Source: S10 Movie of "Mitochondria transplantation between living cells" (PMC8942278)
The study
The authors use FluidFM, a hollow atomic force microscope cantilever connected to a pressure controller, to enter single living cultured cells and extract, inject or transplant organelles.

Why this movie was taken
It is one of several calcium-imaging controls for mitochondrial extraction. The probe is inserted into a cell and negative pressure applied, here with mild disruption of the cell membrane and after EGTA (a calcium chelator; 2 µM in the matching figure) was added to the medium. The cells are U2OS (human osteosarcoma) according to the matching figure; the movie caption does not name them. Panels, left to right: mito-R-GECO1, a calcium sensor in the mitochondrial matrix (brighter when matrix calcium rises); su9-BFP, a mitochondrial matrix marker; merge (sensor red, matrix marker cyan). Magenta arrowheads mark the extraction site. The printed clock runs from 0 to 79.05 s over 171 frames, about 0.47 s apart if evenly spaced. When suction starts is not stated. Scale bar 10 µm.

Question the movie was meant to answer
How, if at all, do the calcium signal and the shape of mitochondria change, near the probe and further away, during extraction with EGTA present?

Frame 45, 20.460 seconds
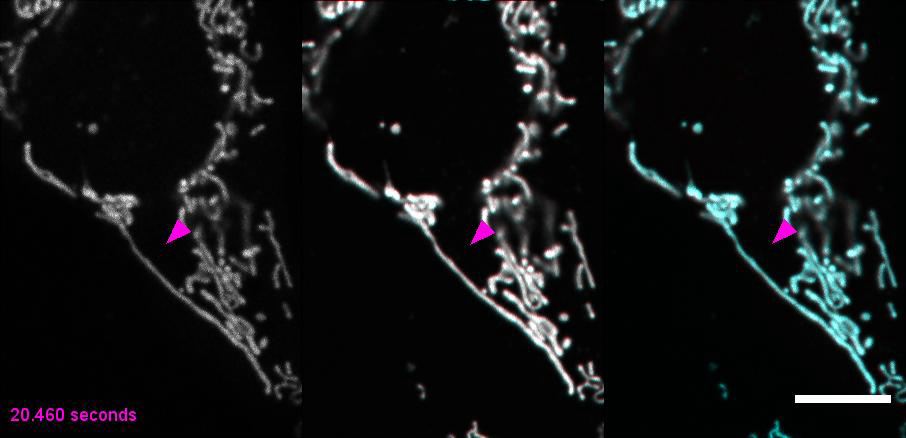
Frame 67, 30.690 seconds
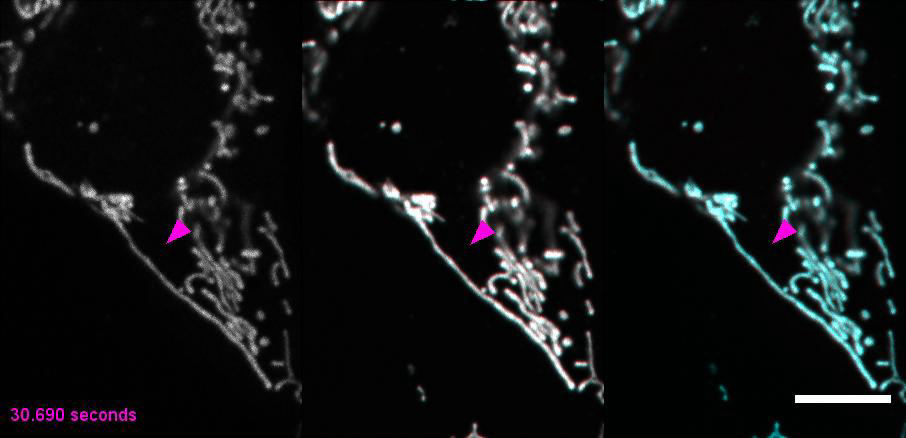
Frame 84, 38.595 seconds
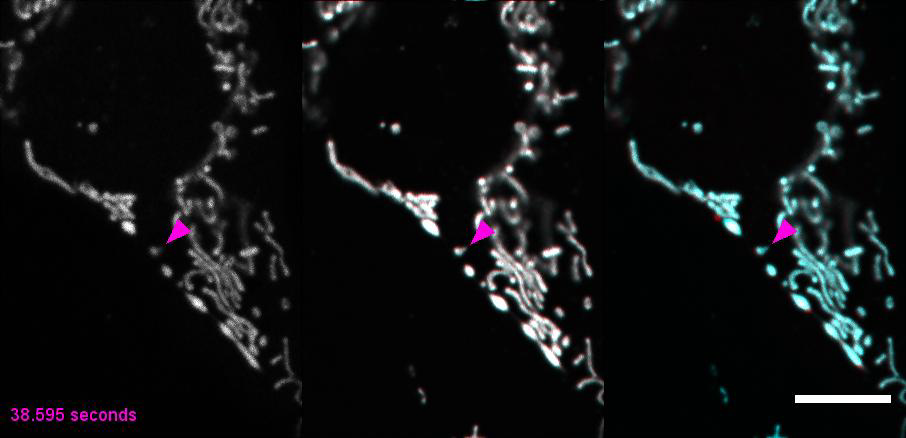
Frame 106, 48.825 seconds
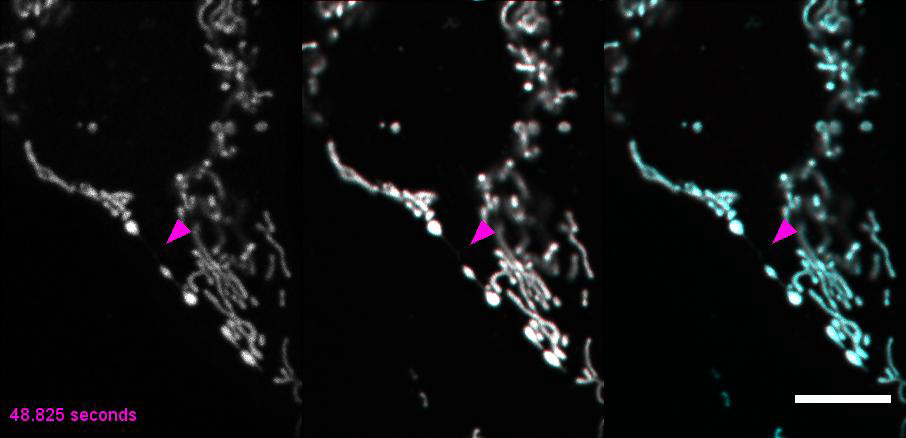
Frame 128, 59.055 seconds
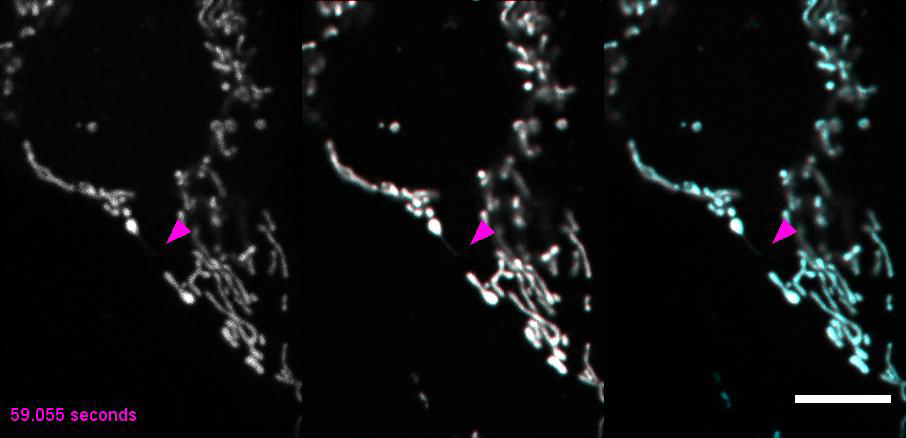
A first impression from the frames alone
Pearling spreads along one pulled tubule in about two seconds, after a short period of inward pull. The tubule passes its original line at about 34 s, spindles appear next to the site at about 36.7 s, and beading reaches the far end by 38.6 s, while tubules lying beside it stay smooth. The order and the restriction to one connected organelle suggest that membrane tension or matrix pressure travels along the tubule, not a diffusing cytosolic signal. The delay between first traction and first beads suggests a threshold. The front speed could yield effective membrane drag and tension inside a living cell.

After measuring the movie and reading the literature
Sucked mitochondrion beads; far tip responds at once
When suction slowly drags one thread-like mitochondrion sideways, it abruptly breaks up into beads, and in this one recording its far tip pulls back in the same video frame as the first gap near the probe; the paper already describes the main effect.

In this control with EGTA, one long mitochondrion along the cell edge is dragged toward the probe and turns into a row of beads. I asked whether the beads travel outward from the suction site. Pressure was not logged with the movie and no faster recording exists, so the cause of onset is untested.

The slow pull is real. From frame 68 to 80 the tubule beside the site moves about 0.7 µm sideways and thins there, while the shaft 10 µm away hardly shifts. Beading comes abruptly at frames 80-82 in both channels. Of three neighbours measured, two are usable and neither beads. Sensor signal does not rise beforehand. A mechanical load confined to the pulled organelle is well supported here, though in S9 a second tubule beads later.

A single front from site to tip is not. Necks do complete in order, at frames 80, 81, 82 and 85, which is what the first reader saw. But the free tip, about 18 µm off, speeds up at frame 80, with the first neck. Against each position's own trend, 6 of 8 segments change at frame 80 in the matrix channel and the other two, at 12 and 15 µm, one frame later; in the sensor channel all 8 change at frame 81. That score also picks up sliding. The late middle would fit beading from both ends.

Other movies are mixed. In S5, 4 of 6 windows are below half at frame 155, the outer right at 156 and the outer left at 157: near-simultaneous, yet outward. In S9 the matrix channel gives distal necks at 224-225 and proximal at 226, but the sensor channel has a proximal neck at 220. A fast front is therefore not excluded, and the first reader's refuting condition is met only in part, in one tubule.

Drag and tension cannot be drawn from this. S6B Fig shows the same tubule over about 17 s, the movie stamp 79 s. In the sister experiment, S6A landmarks match S9 frames at 0.1 s each, against about 0.468 s stamped. An S6B arrow then falls near frame 78-79, so onset may be a pressure step, although one early S6B landmark does not fit that scale.

The paper already states that the transition spreads over tens of micrometres along connected tubules, in milliseconds to seconds, through tension and without calcium, and shows this tubule. What is left is small: the tip responds within a frame of the first neck, in 1 of 1 tubule. A faster recording with a logged pressure ramp would settle the rest.

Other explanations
(1) Fast outward front, of roughly 5-10 µm per frame or more. For: completion order in S10; S5 outer windows 1-2 frames late; S9 GECO. Against: tip at frame 80 in S10; BFP distal necks 224-225 before proximal 226 in S9. About 0.3. (2) Beading from both ends, site and free tip, middle last. For: 12 and 15 µm segments last in S10. Against: the 9 µm segment already changes at frame 80 (16%). About 0.3. (3) Diffusing calcium signal. Against: GECO in the tubule corridor does not rise before beading (1.00 at frame 72, 0.82 at frame 80, partly because the tubule leaves the corridor); in S9 GECO rises about 5-fold in the affected region and in neighbours over frames 33-51, some 170 frames before beading. About 0.03. (4) Pressure step at onset, not a threshold. For: S6B arrow. Against: traction visible from about frame 68-72. About 0.45. (5) Matrix pressure or fluid withdrawal, not membrane tension: not separable with matrix labels. (6) Artefact. BFP beads saturate, so bead brightness is unusable, but necks and tip agree in both channels and frame differences show no splice at 74-88. About 0.02.

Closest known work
Nearest opened: PMC8942278 (source), same phenomenon and same tubule in S6B; what is left is tip timing in 1 tubule and the order of necks in 3. PMC13627768 (review, opened passages): pearling as tension-driven, no critical value measured in living mitochondria; cites Goldstein 1996 on front propagation in tubular vesicles and Landoni 2026 (neither opened). PMC10998583 (opened at search words): tensile force drives tail-autotomy fission; the words pearl, beads and propagat gave no passage. Abstract only: PMC5679753 (force triggers fission), PMC11617631 (fission of double-membrane tubes under tension), PMC11706780 (axonal pearling).

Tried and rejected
My first report said S5 necks along about 20 µm in a single frame and that S9 shows no order; the numbers in a check do not support either, and both are corrected here. A control region on the upper-left tubule was badly placed: BFP rose about 3-fold and GECO about 2-fold as the tubule moved into it. A 50% threshold gave an apparent front; trend scores and the tip track qualified it. The first tip tracker failed; the second returns no value up to frame 67 (BFP) or 68 (GECO), and at BFP frame 69. S9 tracing gives values only at necks, and its GECO has a step near frame 220 that may distort the proximal neck. No front speed is given, because onset is frame-limited and the clocks disagree.

